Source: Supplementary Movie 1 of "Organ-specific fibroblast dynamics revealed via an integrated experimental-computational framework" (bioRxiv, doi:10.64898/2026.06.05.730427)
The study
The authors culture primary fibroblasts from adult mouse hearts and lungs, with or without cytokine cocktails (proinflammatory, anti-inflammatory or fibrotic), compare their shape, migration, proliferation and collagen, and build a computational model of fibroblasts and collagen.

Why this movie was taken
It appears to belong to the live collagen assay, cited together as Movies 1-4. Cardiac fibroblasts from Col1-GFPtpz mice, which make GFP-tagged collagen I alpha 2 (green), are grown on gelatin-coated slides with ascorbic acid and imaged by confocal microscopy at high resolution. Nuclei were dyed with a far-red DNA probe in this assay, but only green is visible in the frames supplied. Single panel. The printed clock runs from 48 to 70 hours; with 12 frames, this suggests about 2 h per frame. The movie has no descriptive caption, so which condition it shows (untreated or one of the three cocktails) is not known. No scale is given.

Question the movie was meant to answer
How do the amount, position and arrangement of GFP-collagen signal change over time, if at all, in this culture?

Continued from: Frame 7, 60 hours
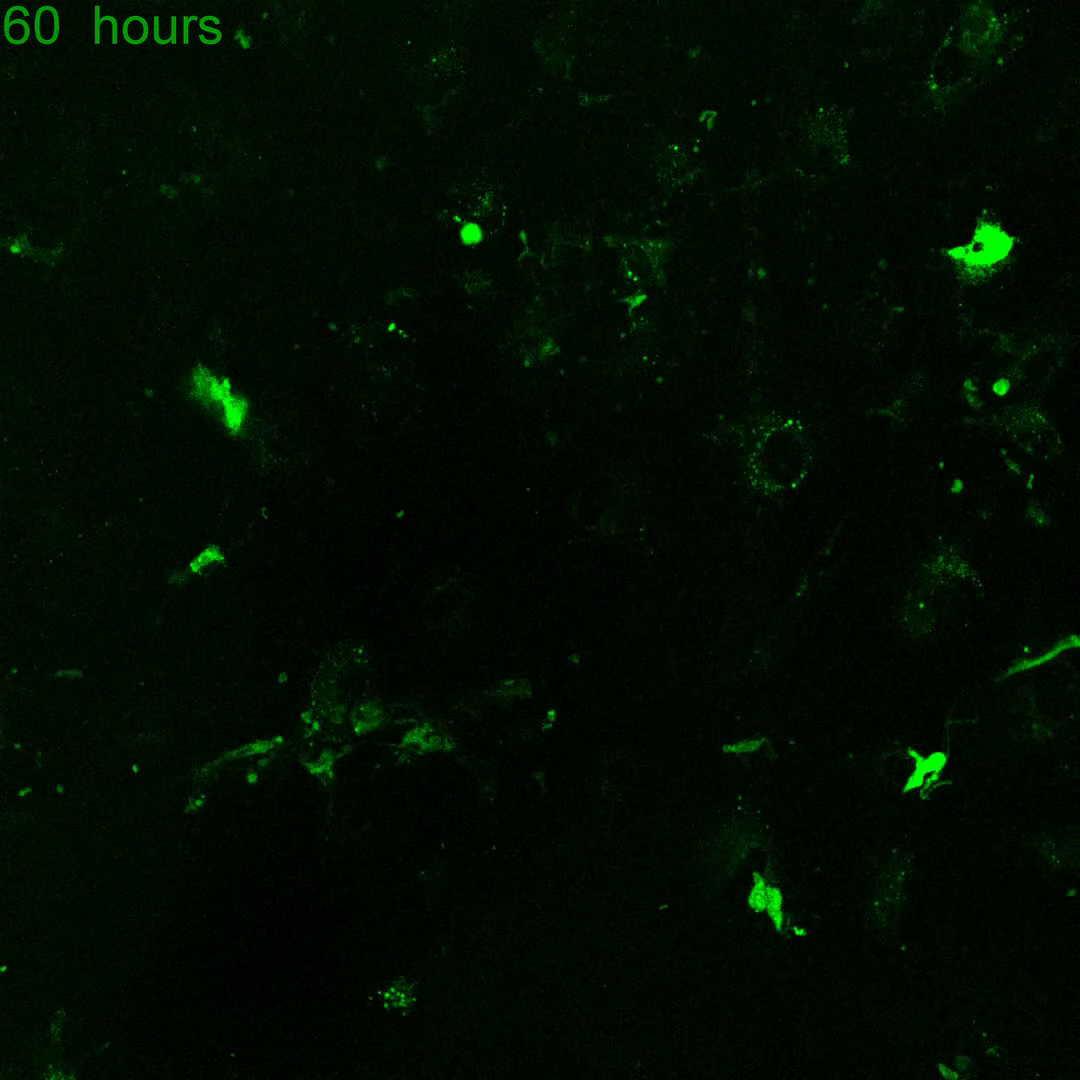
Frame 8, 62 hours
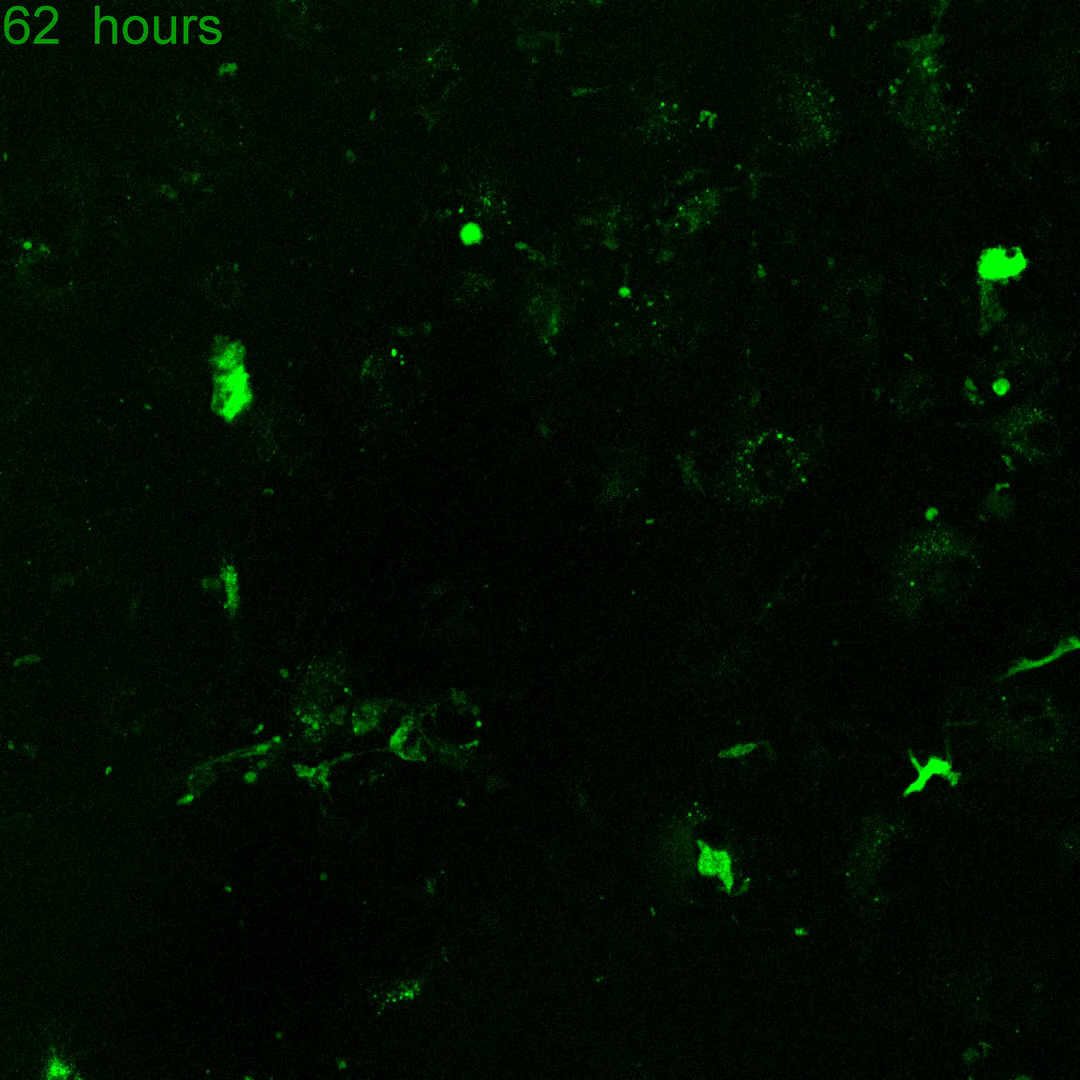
The fibroblasts are now visibly pulling their collagen into new shapes, and one carries a large piece of it across the culture. The two-lobed clump at lower right moves about its own length together with the hazy patch and a few puncta, while the fragment beside it at 60 hours stays exactly where it was. That strengthens the case for a cell hauling an aggregate, on its surface or inside, and makes it plausible that a piece was left behind.

At the ragged deposits, material that was a loose patch now curves beside a dark oval edged with puncta, probably a second cell's nucleus. The thin strand joining it to the neighbouring deposit is not new, since a fainter arc was there at 56 and 58 hours, but it is now sharper. Traction would explain both, though new deposition or focus could contribute. The anchored clump is also drawn into branched arms, so it is held in place but deformable.

The intensely labelled body at upper right compacts, keeps its small void at its edge and trails a dimmer tail, consistent with a contracting cell. The ring-bearing cell keeps its perinuclear puncta. The ribbon holds, and strands remain local, not a network.

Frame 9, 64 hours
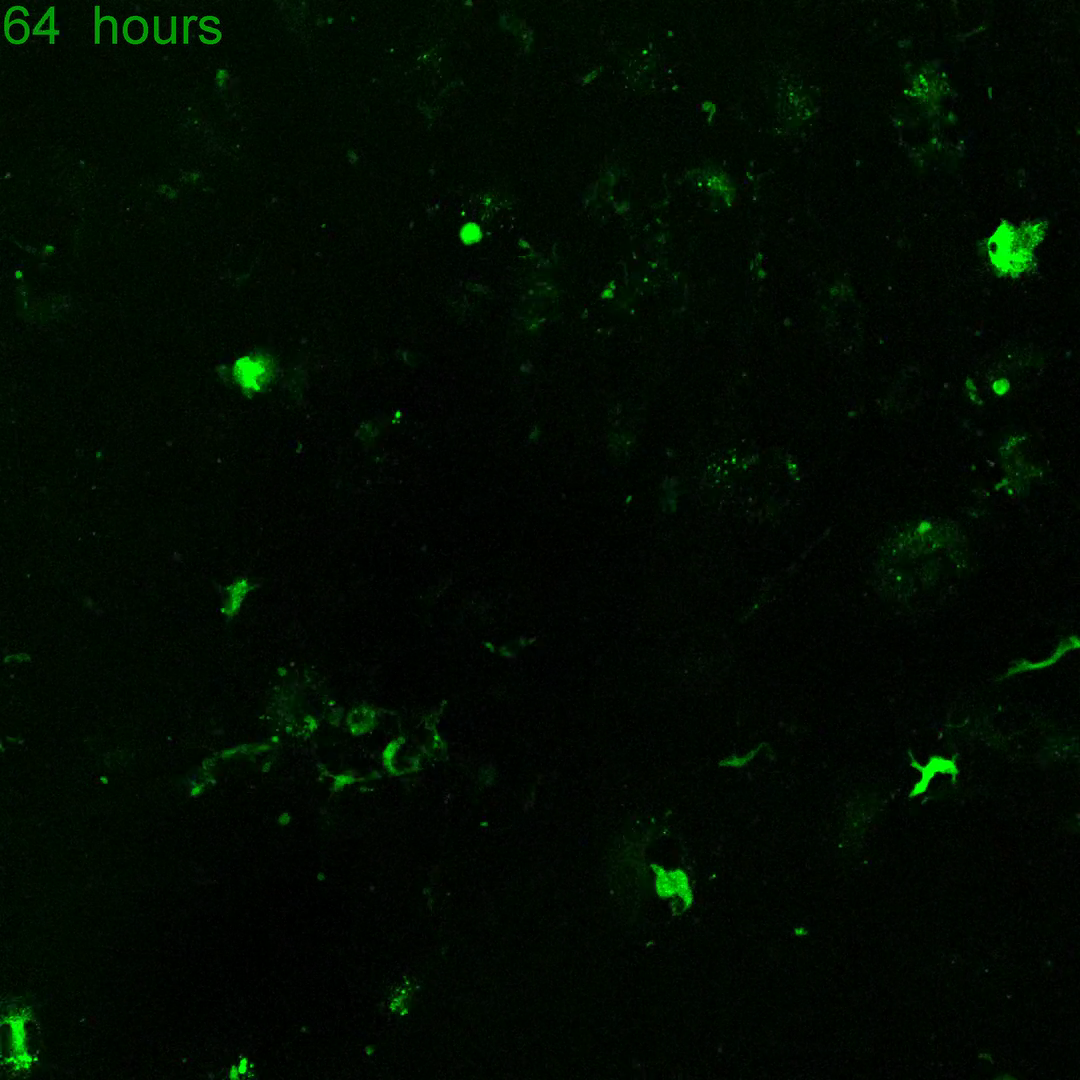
The fibroblasts keep cycling between contraction and spreading while hauling collagen, with little sign of new fixed matrix. The intensely labelled body at upper right loses its trailing tail and broadens into a ragged fringe, its small void still present. Re-spreading after retraction strengthens the case for a living cell over an inert aggregate. The bright body on the left instead shortens into a compact core with a hazy halo, about half its earlier bright area, as in rounding or folding.

The lower-right clump travels again with its haze, now beside a dark oval that is probably the carrier's nucleus, while the small fragment stays put. In the ring-bearing cell, fewer puncta remain bright and they form two groups around a less distinct nucleus, so its perinuclear pool is shrinking, being rearranged or slipping out of the optical plane. By contrast, a cell to one side of it, which has been moving into view since about 58 hours, now shows diffuse label as well as puncta, probably ER full of procollagen.

At the ragged deposits, one piece bends into a crescent, but the linking strand persists as a thicker band, so this matrix deforms without yet breaking. The ribbon and anchored clump hold, and no network has formed.

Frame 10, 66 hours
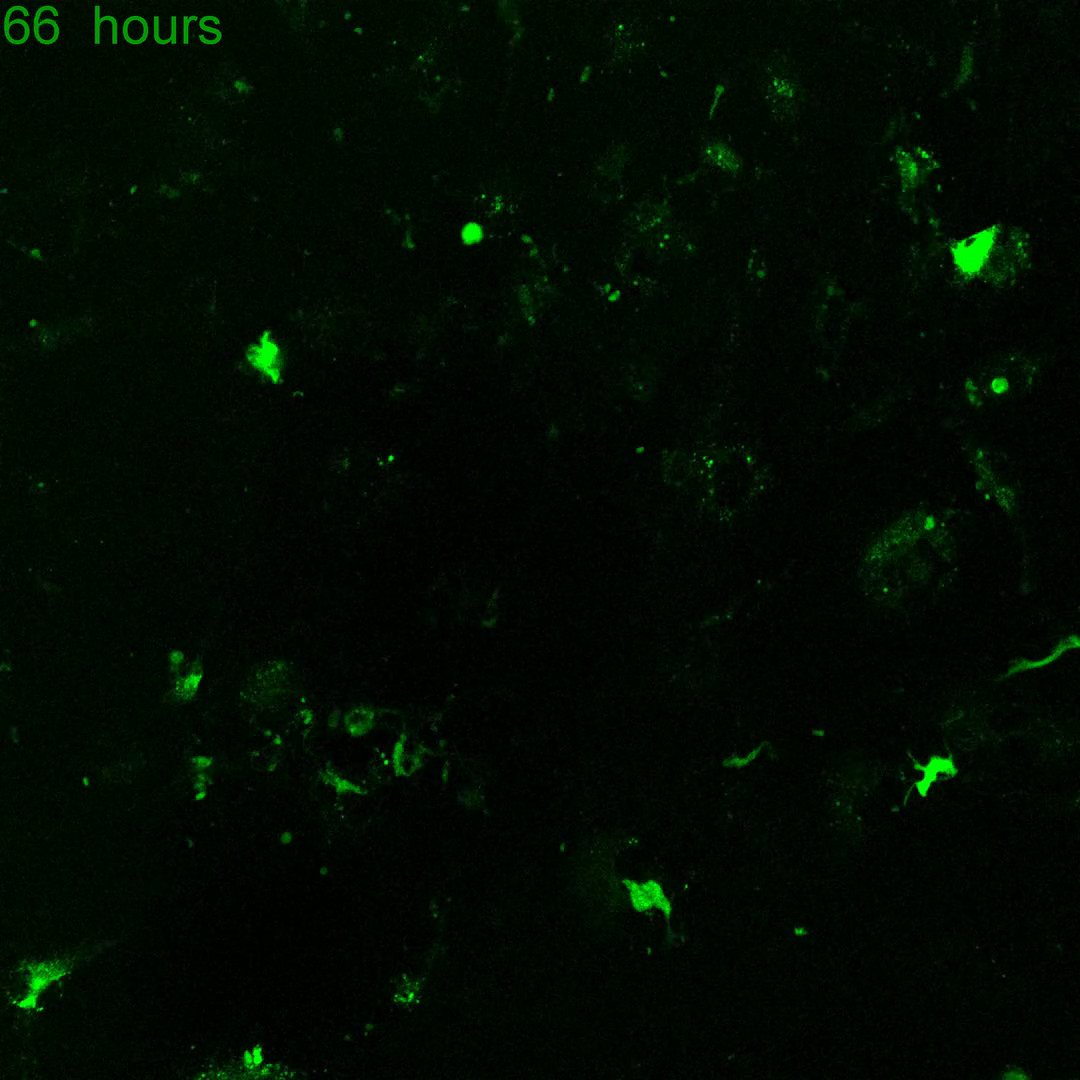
The fibroblasts are now undoing some of the collagen links they drew out, while hauling the larger masses onward. At the ragged deposits, the strand that had linked two pieces since at least 56 hours is lost, the crescent opens into a narrow loop, and the long strand on the left is reduced to separate clumps. Traction could have snapped them, or cells may have taken up or degraded pieces; a focus shift could hide thin strands.

The anchored clump puts out a short curved strand on the side where a dim, punctate cell, which has been crawling up past the clump since 60 hours, now lies close to it. Contact and pulling by that cell would explain the strand.

The intensely labelled body at upper right moves on and becomes a sharp-edged wedge against a dimmer, punctate patch. That patch may be the cell carrying it, so a cell hauling an aggregate is again as plausible as one collagen-filled cell. A separate punctate cell that came in from the nearby edge of the field now trails a line of puncta toward it. The lower-right clump and its dark oval advance together, trailing a tail, as expected of hauling.

In the ring-bearing cell, puncta again surround a clear nucleus, so their separation was transient or a focus effect, but far fewer are bright than at 58 hours. The ribbon holds, and no network has formed.

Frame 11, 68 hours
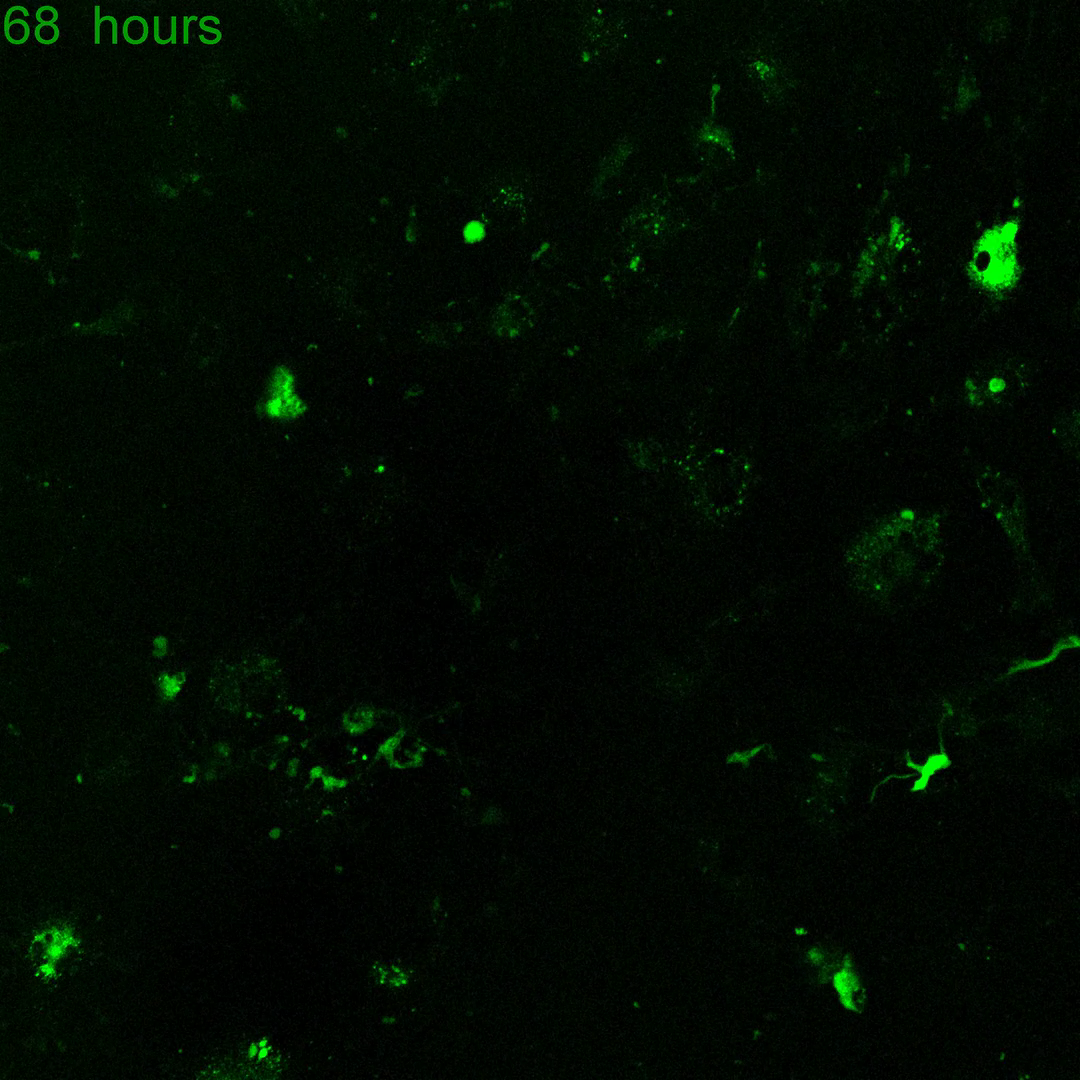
The fibroblasts keep pulling collagen about, and one strand of the anchored clump is being drawn out while its core stays put. The curved strand that appeared at 66 hours roughly doubles in length toward the dim, punctate cell beside it, and that cell has moved on in the same direction. Traction by this cell is the simplest explanation; growth at the strand's end or a focus change could add to it, but the clump's bright core does not enlarge. The clump's other strand, which points toward the ribbon, has been there since 48 hours and is only brighter and kinked now, where a second faint cell lies against it.

The intensely labelled body at upper right rounds into a granular mass with a crisp, enlarged oval void and a short projection, and the dimmer patch beside it is no longer distinct. This tips back toward one collagen-filled cell, although a carrier could lie beneath its cargo. A separate punctate cell has now moved alongside it. The lower-left cell loses its long process and gathers its puncta, as in retraction.

The lower-right clump leaves its place, and a similar clump appears beyond the stationary fragment. It is about a third smaller and lies more than three times as far away as the first clump moved in any earlier two-hour step, so a different cell with its own cargo is likelier than a rapid reversal; neither journey was seen. At the ragged deposits, curved strands appear again, so some loss at 66 hours was probably focus or bending. Still no network.

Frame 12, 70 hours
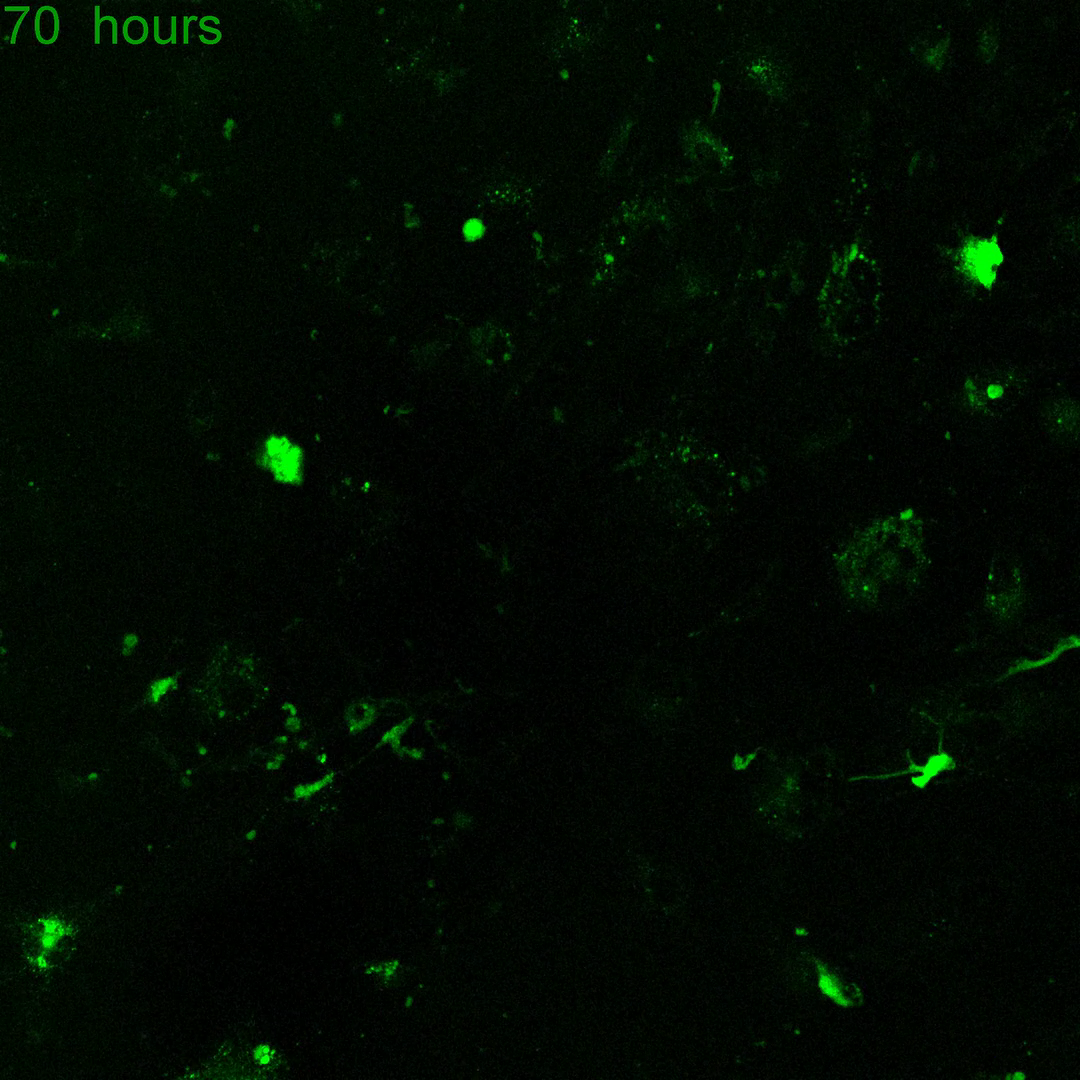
The fibroblasts end the movie still pulling on collagen locally. The anchored clump's curved strand is now straight, probably under tension, and its tip ends at the edge of the dim, punctate cell, whose dark nucleus and puncta have moved further away from the clump. Strand tip and cell have travelled together since 66 hours, which is good evidence that this cell is drawing the collagen out, while the clump's core and the ribbon hold. The same cell has reached a small fixed strand of collagen, which has folded into a compact knot. At the ragged deposits, a lobed clump is drawn into a spindle, and a fine straight strand joins its tip to the neighbouring deposit, as expected if traction aligns matrix between two attachment points. Such a link has come and gone before, so this may be a new connection or the old one back in focus.

The bright body on the left travels about its own length, and its bright area grows by about half. Its stronger signal could reflect re-spreading, concentration or focus rather than synthesis. The upper-right body becomes smaller, its void now a notch at its edge, and spreads a spiky fringe, consistent with a cell cycling its shape. Nearby, the separate punctate cell that approached it now shows puncta ringing a dark oval, probably its nucleus, favouring intracellular or surface-held cargo.

By 70 hours, then, collagen has been moved and remodelled repeatedly, but no continuous fibril network has formed. The labelled area shows no overall rise, although synthesis balanced by loss cannot be excluded, and the treatment remains unknown.

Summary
Fibroblasts fold type I collagen in the ER, secrete it through the Golgi, and assemble, pull on and degrade it outside the cell. The GFP tag marks collagen in all these places. At 48 hours, recognisable signal was mainly in or on cells, as perinuclear puncta, diffuse probable ER label or bright masses, alongside a few anchored deposits. From 50 to 54 hours, cells moved with their cargo while the large fibroblast's puncta regrouped beside its nucleus. It became angular at 56 hours and was gone from view by 58, leaving no collagen trail. The ring-bearing cell lost most of its bright puncta between 58 and 66 hours, through secretion, degradation or focus, while another cell with diffuse label moved into view. From 58 to 66 hours, a clump travelled with a dim haze and dark oval, probably its carrier cell, past a stationary fragment. A strand linking two ragged deposits was present by 56 hours, vanished at 66 and was visible again at 70, probably through traction, though focus contributes uncertainty. The ribbon stayed fixed but dimmed. From 66 to 70 hours, the anchored clump lengthened one strand toward a passing cell while its core stayed put. Rearrangement was far more evident than accumulation.

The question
The movie answers partly. Position and local arrangement clearly change: collagen moves with cells (48, 54 and 60 hours), a clump is carried (58 to 66), and deposits bend or extend strands (64 to 70). The ribbon keeps its position throughout, and no continuous fibril network appears by 70 hours. The amount does not visibly rise: the area above a fixed brightness falls from 2.2 to 1.3 per cent of the field, partly because the background haze fades and the large fibroblast leaves; after background subtraction and with that fibroblast's region excluded, it stays near 2 per cent. The same count doubles in the authors' Supplementary Movie 4, where a fibrous network spreads, so a rise of that kind would have been detected here. Absence of accumulation is not absence of synthesis: cells enter, leave and change focus, the brightest masses are saturated, and secreted collagen in the medium would be missed. With no visible cell boundaries, intracellular and surface-held collagen are hard to separate. The unknown treatment prevents any conclusion about cytokines.

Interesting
First, a cell may haul a collagen aggregate and leave pieces behind: a fragment stays put from 60 to 70 hours while the clump that had covered it moves away. I am fairly confident of hauling, since the haze, dark oval and clump move together, and less so of shedding, because the fragment may have lain beneath. Membrane labelling, z-stacks and surface-only anti-GFP staining would show whether cargo is inside or outside.

Second, the large fibroblast's juxtanuclear puncta coarsen before it leaves view (54 to 56 hours). This could be lysosomal uptake or clustered secretory cargo; confidence is low. Lysosomal identity would not by itself mean degradation, because other cultured fibroblasts take up collagen and reuse it in fibrils by a route with endosomal and lysosomal markers (PMC12595305). Golgi and LAMP1 markers, with lysosome inhibition or secretion block, would discriminate.

Third, a strand of the anchored clump lengthens and straightens as its tip keeps pace with a moving punctate cell (66 to 70 hours). I am confident of the deformation and fairly confident that this cell causes it; in bone-cell cultures with the same kind of tag, local cell motions likewise stretch, bend and straighten fibrils (PMC6759523). Actin imaging, myosin inhibition and traction-force microscopy would test it, while second-harmonic imaging would show whether the strands are fibrillar.

